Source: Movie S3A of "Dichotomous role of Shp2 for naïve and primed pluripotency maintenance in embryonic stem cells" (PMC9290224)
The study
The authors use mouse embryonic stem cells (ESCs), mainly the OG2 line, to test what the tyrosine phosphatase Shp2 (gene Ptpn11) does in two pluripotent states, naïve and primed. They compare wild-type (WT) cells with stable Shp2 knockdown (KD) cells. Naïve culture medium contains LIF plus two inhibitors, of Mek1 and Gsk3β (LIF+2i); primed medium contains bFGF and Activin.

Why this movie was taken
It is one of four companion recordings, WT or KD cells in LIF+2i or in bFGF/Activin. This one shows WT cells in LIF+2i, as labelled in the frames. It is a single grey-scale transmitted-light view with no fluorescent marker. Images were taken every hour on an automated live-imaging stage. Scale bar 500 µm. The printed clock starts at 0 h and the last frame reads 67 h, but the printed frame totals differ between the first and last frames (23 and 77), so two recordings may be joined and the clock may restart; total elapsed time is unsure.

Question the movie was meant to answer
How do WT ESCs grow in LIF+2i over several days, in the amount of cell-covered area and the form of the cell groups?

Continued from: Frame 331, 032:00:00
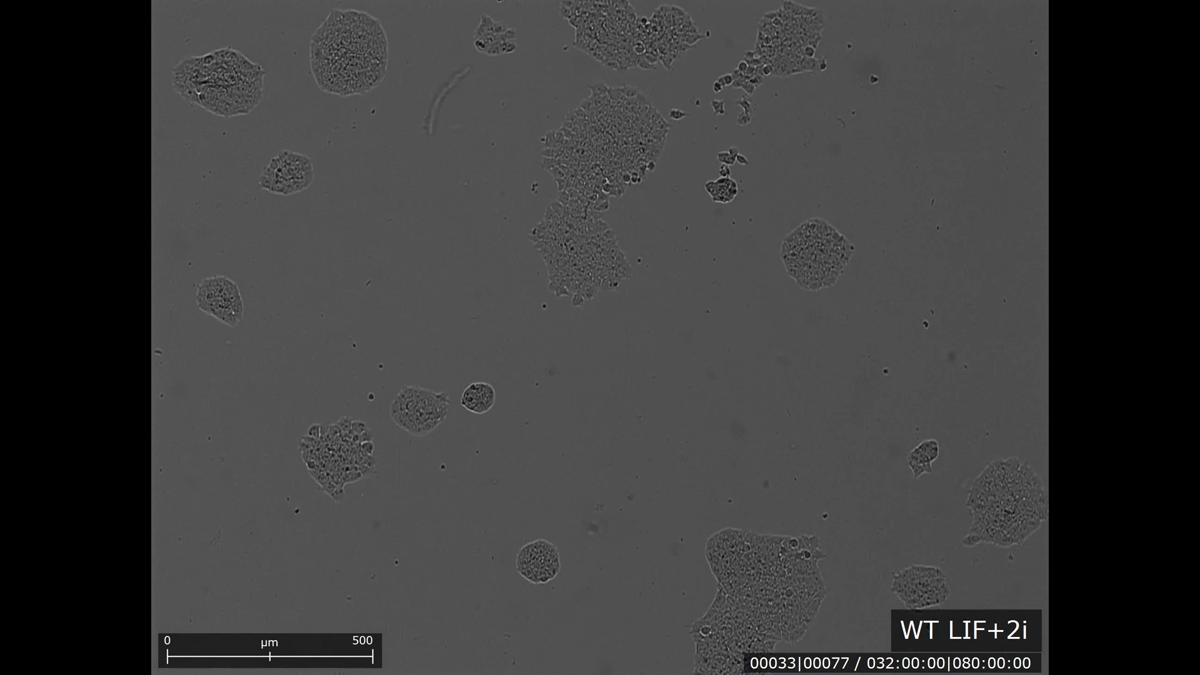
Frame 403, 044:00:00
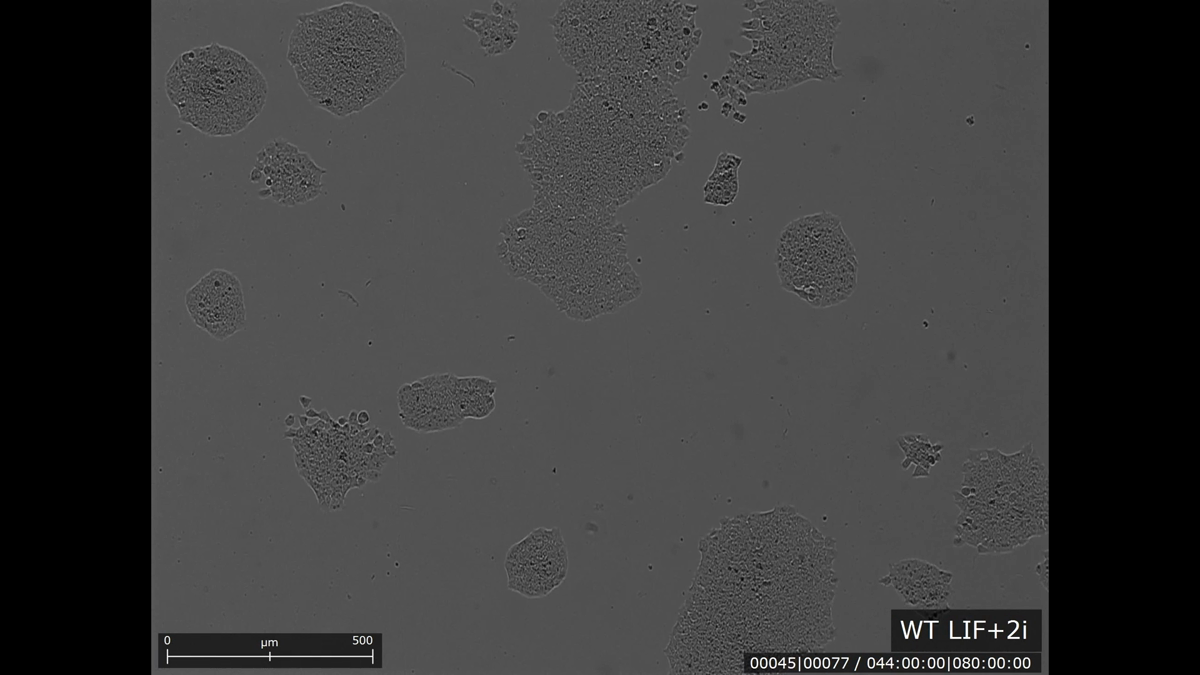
The colonies are still expanding by proliferation, but how tightly their cells pack now affects the area they cover. Among colonies that have not fused, the small one left of the bottom group and the upper-left colony's round neighbour about double in 12 h. The isolated right colony gains only about half, reaching roughly 200 by 230 µm. It and the upper-left colony are angular and spread partway through, then end smoother-rimmed, so compaction may hide some of the cell gain.

Fusion continues: the largest colony touches the top colonies by 34 h and has joined them by 36 h. The small round colony founded by the dumbbell pair, still dense and slow to spread, meets its left neighbour by 41 h, and they share one outline by 44 h. The waist above the companion colony fills in, as does the bottom group's concave flank, probably through division and junctional remodelling. Rounded cells crowd the companion colony's left rim at 38 h and its lower-right rim at 40 h; both margins later flatten as the colony expands, again favouring mitosis over death.

The lower-left group instead sheds angular cells along its upper edge, and the small colony at far right becomes star-shaped, so cohesion remains uneven.

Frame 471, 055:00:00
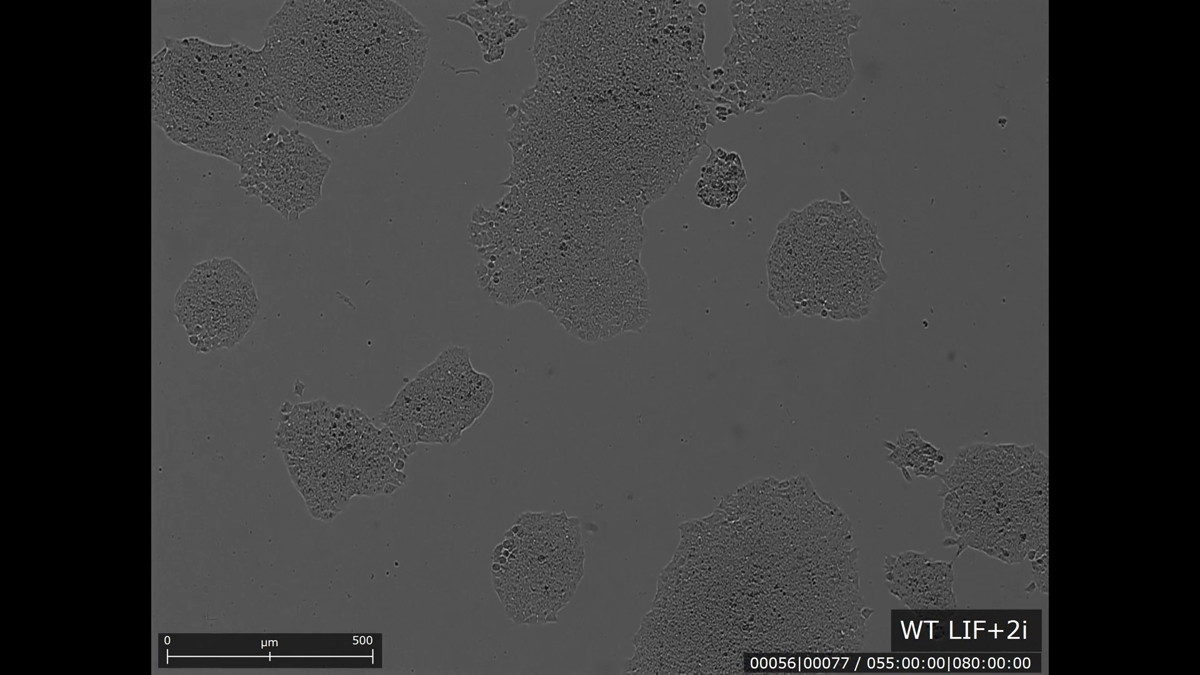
The colonies are still enlarging at roughly the half-day pace expected of naïve ESCs, and growing edges are joining more of them. The unfused far-left and isolated right colonies each about double in area over 11 h, the latter to about 300 µm across. Its renewed gain fits the idea that compaction had hidden some growth, although re-spreading also adds area.

A thin strand links the upper-left colony to the smaller colony below by 52 h, the upper-left colony and its round neighbour touch by 53 h, and by 55 h all three are joined. The recently fused pair loses its notch by 48 h, then meets the lower-left group by 51 h and tilts as contact broadens, perhaps pulled by junctional tension. That group also takes in most of its loose cells, so its poor cohesion was reversible.

Rounded cells move from rim to rim of the companion colony within hours, again favouring mitosis. The small dense colony beside the largest one expands less, probably staying thicker, and by 55 h is tied to it only by a thin strand; the angular groups remain loose.

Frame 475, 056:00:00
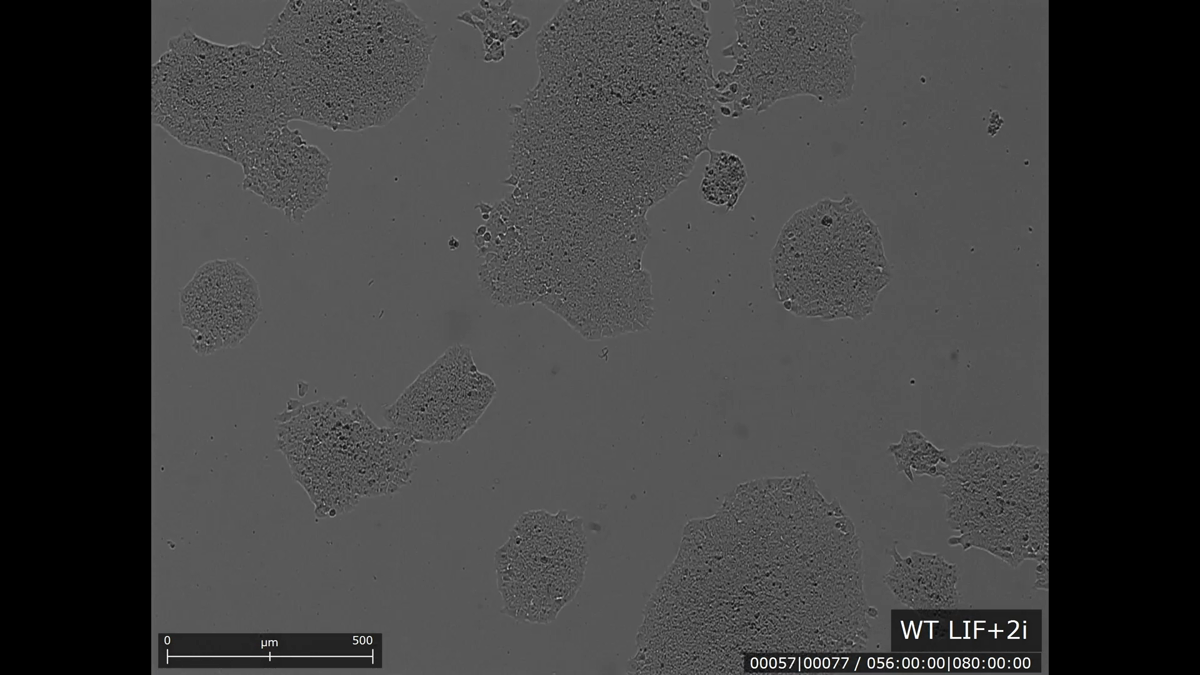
The colonies stop expanding in this hour and several draw in slightly: the far-left colony loses about 6% of its area and the isolated right and bottom-left neighbours about 3%, after gaining a few percent per hour before. The field shifts, the light changes and new loose clumps appear on the dish at the same time, and covered area also falls in the companion knockdown dish, so the plate was probably handled, perhaps for a medium change, and the cells contracted in response.

Contacts between colonies meanwhile go both ways. The star-shaped group at right closes its gap with the edge colony, and the small colony below the upper-left pair broadens its junction. The pointed strand linking the edge colony to the colony beneath it has instead gone, leaving a smooth concave margin, probably because cortical tension, or the disturbance, overcame a young adhesion. First contact therefore does not guarantee fusion.

Rim cells are also re-spreading. Rounded cells disappear from the left rim of the small colony beside the bottom group and mostly from the isolated right colony's lower edge. The companion colony's left rim still carries rounded, loosely packed cells. A dark clump now lies on bare dish about 50 µm outside that rim; it was absent an hour earlier, so it is probably settled dead cells or debris rather than part of the colony.

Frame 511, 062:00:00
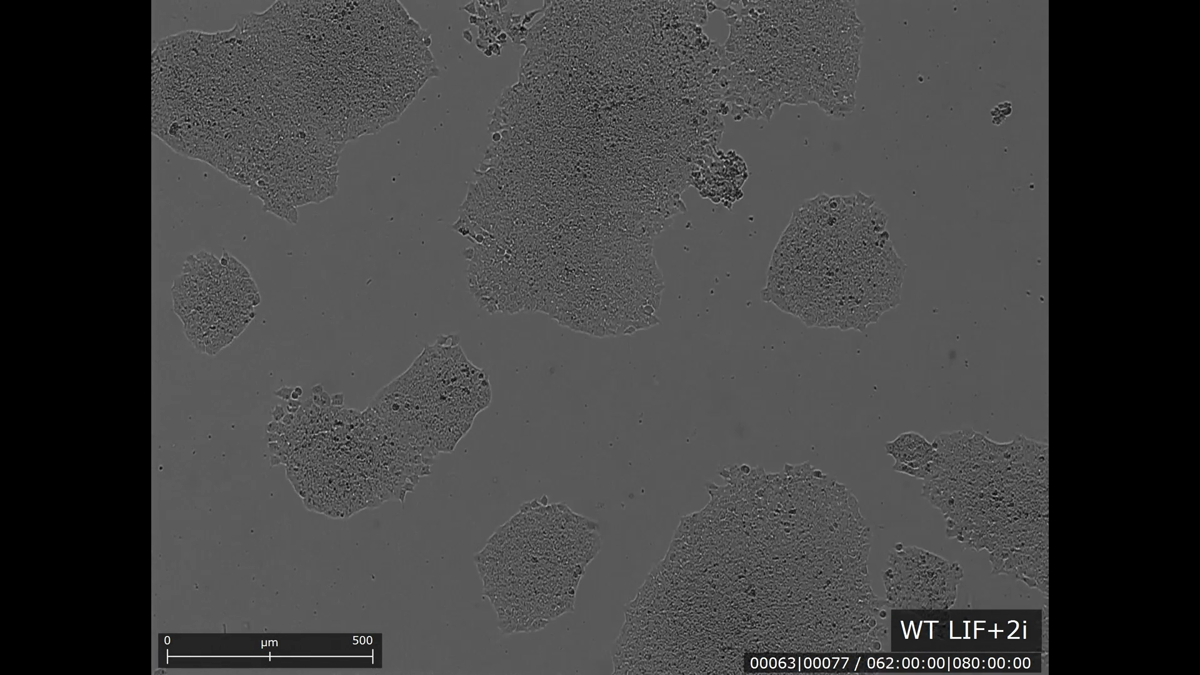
After a further hour with little gain, expansion resumes from about 58 h and turns neighbouring colonies into continuous sheets, probably as division pushes cells outward and E-cadherin junctions seal where edges meet. The cleft beneath the upper-left pair fills by about 59 h, and the narrow neck joining the lower-left group to its neighbour becomes a broad junction. Cells also close most of the gap between the largest and top-right colonies, leaving a small cell-free pocket.

Over the six hours the isolated right colony gains roughly a quarter in area, to about 340 µm across, and the small colony beside the bottom group gains about two fifths. Both become more angular, so spreading adds to proliferation; the far-left colony gains less.

The companion colony's rounded left-rim cells flatten into an advancing margin by 58 h, so weak adhesion or death there looks less likely than temporary rounding. That margin reaches the loose dark clump by 59 h and then carries it at its edge. The small dense colony's thin link to the largest becomes a broad contact, but it stays distinct and refractile, probably because its cells remain piled up.

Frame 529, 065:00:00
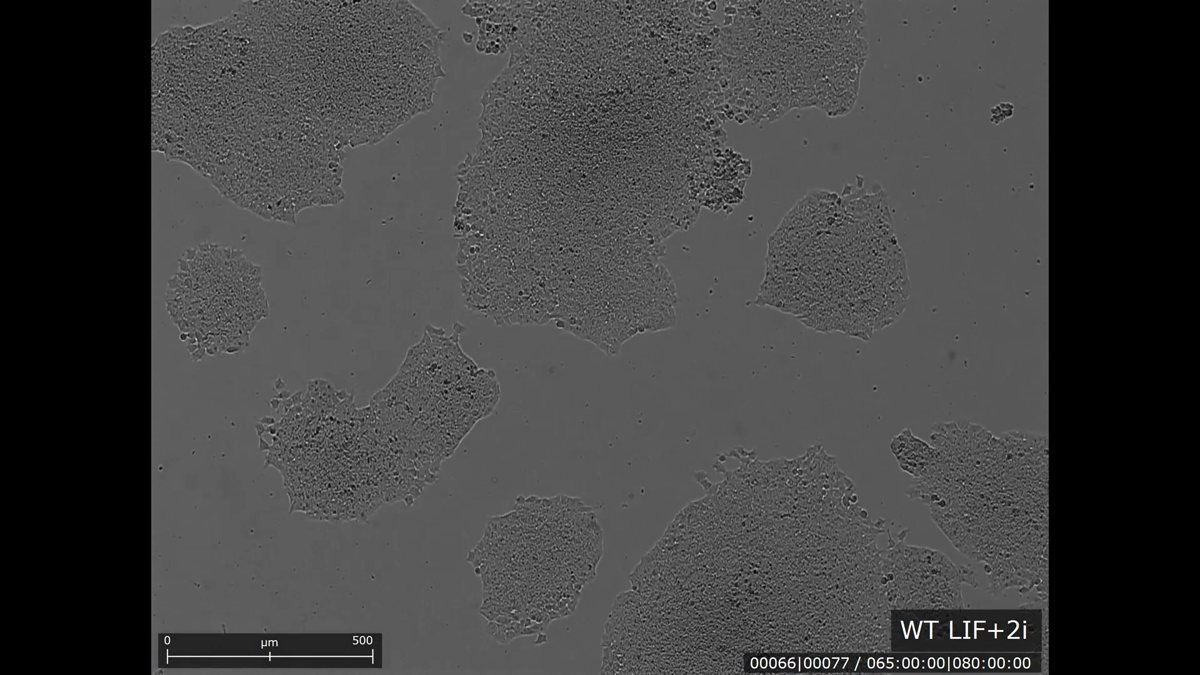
Proliferation and outward spreading of the rim are closing the remaining gaps between colonies, and faster than before. The bottom group reaches the small colony at its right and by 65 h they share a boundary, while cells largely fill the pocket left between the largest and top-right colonies; E-cadherin junctions probably then hold these contacts.

All three unfused colonies gain 20–30% in area within three hours. The far-left one, which lagged earlier, grows by about a third and its rim turns scalloped; the small colony beside the bottom group gains about a quarter, and the isolated right colony about a fifth while drawing out a pointed corner, probably by actin-driven protrusion. A half-day cycle alone would give just under a fifth, so re-spreading after the earlier contraction probably contributes.

On the companion colony's left rim, rounded cells come and go as elsewhere, and flat cells advance around them. The one dark object that persists there is the loose clump that the margin reached earlier, so it is not evidence that rim cells are dying in place. The dense colony broadens its contact with the largest but stays refractile, so its cells probably remain piled up.

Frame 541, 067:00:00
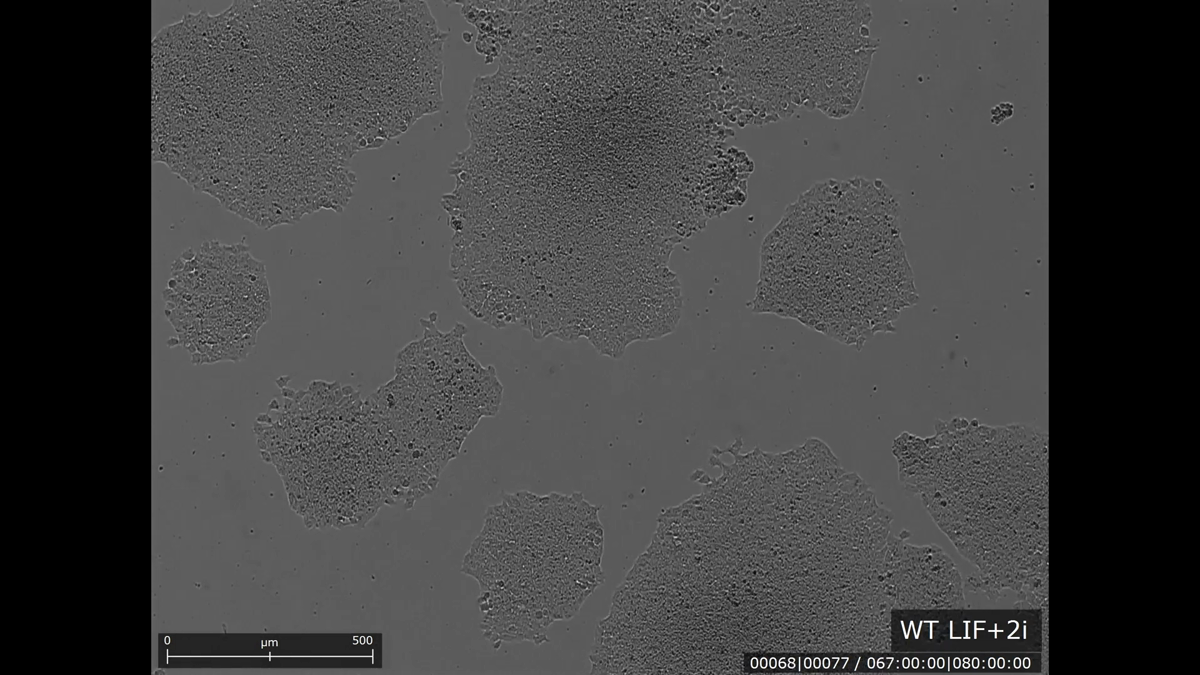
The colonies are still expanding at their rims by division and spreading, and their cells remain cohesive sheets with bare dish between them. The three unfused colonies each gain about 13–16% in area, at or slightly above what a half-day cycle predicts, though two hours is a weak test. The isolated right colony takes stray cells into its upper edge and draws out its lower corners, probably by actin-driven protrusion.

Piled or rounded cells are also flattening. The dense knob on the lower-right edge colony spreads into its rim, and the bottom group's rounded upper-right cells give way to a smooth margin. On the companion colony's left margin, the rounded cells seen at 65 h are mostly gone by 66 h and the edge continues to move outward, which fits re-spreading; the small dark patch that remains is the clump the margin reached hours before.

From scattered founders, these wild-type cells have made broad, mostly flat sheets rather than uniform domes. Pluripotency cannot be read without markers, and any Shp2 effect needs the knockdown recording beside this one.

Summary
Mouse ESCs in LIF+2i multiply in adherent groups: LIF–STAT3 and the two inhibitors are known to sustain self-renewal, while E-cadherin probably holds cells together. The movie begins with scattered, mostly single or few-cell bodies. In the first segment (0–17 h), some pairs divide, staying close, and small groups form.

After the clock restarts, the same field holds small colonies. They expand through 16–28 h by division and spreading, many nearly doubling in area per half-day, although growth differs between colonies: the one founded by the initial dumbbell pair stays small and dense, while a single compact founder makes the much larger companion colony. From 20 h, neighbours meet and fuse. Around 28–32 h, rounded rim cells come and go within an hour or so, probably mitosis followed by re-spreading, while edges protrude and retract.

Between 36 and 55 h, several colonies join, loose groups regain cohesion, and compaction or spreading alters area independently of cell number. Expansion stalls at 56–57 h, when the plate seems to have been handled, then resumes quickly. By 62–67 h, broad sheets dominate, their clefts largely filled, with bare dish remaining between them. Lineages within colonies, molecular activities and pluripotency are not visible.

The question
Largely, for this field. Covered area rises from about 1% at first to 2–3% at 17 h, roughly 5% at the restarted 4 h, 14% at 31 h, 36% at 55 h and 54% at 67 h, an overall doubling time of about 17–19 h after the restart. The isolated right colony, which grows without obvious colony fusion, widens from about 70–90 to roughly 400 µm between 4 and 67 h. That is an average area doubling of about 14 h (near 12 h before 31 h, near 15 h after), close to the median 13.25 h cell cycle measured elsewhere in 2i+LIF [PMC6541595].

Form changes from scattered cells to compact or angular colonies, then merged, mostly flat sheets. The clock gap prevents one continuous growth curve, and area is not cell number. In the companion knockdown recording in the same medium, colonies stay rounder and smoother-edged and cover only about 22% by 66 h, but it began with similar sparse cover and is also a single field, so it suggests rather than proves a Shp2 effect.

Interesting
1. These wild-type colonies become flat and sometimes angular, although naïve ESCs are often domed and the knockdown colonies in the same medium stay round. Shp2-null ESCs were also described as densely packed with smooth outlines [PMC2655646]. Stronger substrate adhesion or an altered cell state in wild-type cells could explain this; the shape is clear, the cause is unknown. Measure height by confocal imaging, test adhesion on different matrices, and stain for E-cadherin, Nanog and Klf4 in both lines.

2. The dense colony beside the largest sheet stays refractile to 67 h even after broad contact, and between 4 and 52 h it gains only about three- to fourfold in area, against about twelvefold for the isolated right colony. Its cells may be piled up through stronger cell–cell adhesion or weaker substrate adhesion; differentiation or dying cells are alternatives. I am fairly sure it differs, but not why. Image z-stacks with adhesion, viability and pluripotency markers.

3. Rounded cells are conspicuous at rims and usually turn over quickly, which mitosis probably explains. The one dark object that persists on the companion colony's left margin is a loose clump that lay on bare dish at 56 h and was reached by the advancing edge at 59 h, so it gives no evidence of death in the rim. Rim enrichment may only reflect easier visibility, since cycle length was similar at centre and periphery in other work [PMC6541595]. Track H2B-labelled nuclei every few minutes with a caspase reporter, comparing rim and interior.

4. Colony expansion pauses after the field jumps at 31 h (in some colonies) and 56 h (in the unfused ones), and the knockdown dish jumps at the same times. Handling or a medium change probably made the cells contract briefly, followed by faster re-spreading at 62–65 h; a purely optical effect is less likely because area stays flat at 57 h once the image is steady. Repeat with mock handling and without any interruption.

